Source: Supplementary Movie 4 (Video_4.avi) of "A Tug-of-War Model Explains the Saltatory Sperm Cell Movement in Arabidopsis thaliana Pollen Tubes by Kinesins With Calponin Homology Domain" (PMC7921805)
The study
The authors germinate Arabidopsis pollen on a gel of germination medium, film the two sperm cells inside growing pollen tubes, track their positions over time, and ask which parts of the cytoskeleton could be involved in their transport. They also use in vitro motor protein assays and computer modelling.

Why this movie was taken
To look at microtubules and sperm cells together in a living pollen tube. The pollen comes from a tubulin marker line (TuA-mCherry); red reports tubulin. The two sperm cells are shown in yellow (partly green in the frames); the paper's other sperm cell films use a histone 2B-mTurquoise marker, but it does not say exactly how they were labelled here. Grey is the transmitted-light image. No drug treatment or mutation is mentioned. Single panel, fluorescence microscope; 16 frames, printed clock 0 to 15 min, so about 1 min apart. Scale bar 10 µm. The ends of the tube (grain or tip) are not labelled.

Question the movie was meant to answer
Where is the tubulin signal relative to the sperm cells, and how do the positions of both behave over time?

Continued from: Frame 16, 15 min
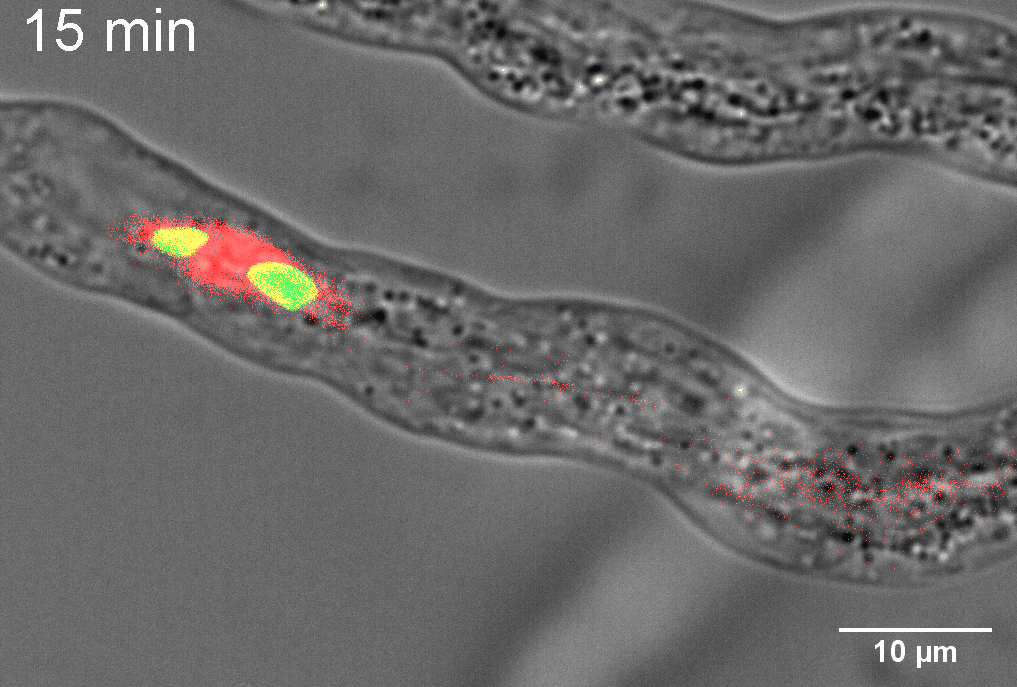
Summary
The pollen tube's vegetative cell carries its two sperm cells as a linked pair through moving cytoplasm. The pair creeps about 2 µm by 2 min, runs 19–20 µm by 3 min, pauses, and advances about 5 µm by 5 min. It then backs up 12 µm or so by 7 min, stalls at 8 min, and recovers that ground by 9 min. Smaller reversals follow at 10 and 12 min, each about regained within a minute, before a last run of 9–10 µm ends at 15 min. Net progress is about 36 µm, less than half the distance travelled. The faster runs average 0.1–0.3 µm/s, similar to actomyosin-driven lipid droplets in Arabidopsis pollen tubes (about 0.2 µm/s, PMC10346980), whereas the first creep is more than tenfold slower. The sperm stay roughly 7–9 µm apart, although one is probably out of focus at 8 min. A dense TuA-mCherry domain, about 14–24 µm long, accompanies them while changing shape. Sparser streaks, probably vegetative microtubules, change largely independently. Opposing motors or switching between streaming lanes could explain the shuttling; the force source was not tested. In other work on the vegetative nucleus, streaming influences its back-and-forth movement, while microtubules and kinesins restrain and direct it (PMC11211427).

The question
Tubulin is concentrated around and between the sperm, extending beyond them as tapers, and this domain moves with the pair in both directions. The 0, 5, 12 and 15 min frames show this best, and the 7–9 min reversal confirms it. A second, sparse pool stays along the tube, most clearly at 8, 11 and 12 min, and does not travel with the pair. The movie therefore answers the position question clearly at this resolution, except for one sperm at 8 min. It answers the mechanism only partly: comigration is shown, but not whether tubulin lies inside the sperm or around them, is polymerised, or generates force. Several tagged tubulins in Arabidopsis accumulate around sperm without outlining filaments (PMC11211427), so brightness here need not mean microtubules. Tube tip direction is also unknown.

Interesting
First, the sperm link may be elastic. Spacing widens to about 9 µm when the pair first backs up (6 and 10 min) and falls to 7.4 µm at 15 min. Confidence is low to moderate because tilt could mimic this; fast 3D tracking with a membrane marker, or laser-cutting the link, would test it.

Second, the tubulin domain reversibly changes between a slim spindle and a broader body (12–15 min), and its end facing the net direction of travel is the longer one in most frames, even before some backtracks. Sperm microtubules may deform under load or reorganise, and the longer end may be a sperm projection. Shape change is fairly certain in outline, but the display is saturated, so brightness and focus also alter the outline; sperm-specific tubulin and microtubule-end markers, with microtubule or actin inhibitors, could separate these.

Third, granule-poor cytoplasm repeatedly lies ahead of the pair, always on the same side (clearest at 0–2, 9–10 and 15 min), and the pair itself occupies its first site by 3 min, so it is not a fixed compartment. It may be the vegetative nucleus leading a male germ unit, or a vacuole. The nucleus precedes the sperm in most Arabidopsis tubes (PMC11828830), which would place the tip on that side. Confidence is low, since the zone cannot be followed as one body; a vegetative nucleus marker, and mutants that disrupt that nucleus's movement, would test it.

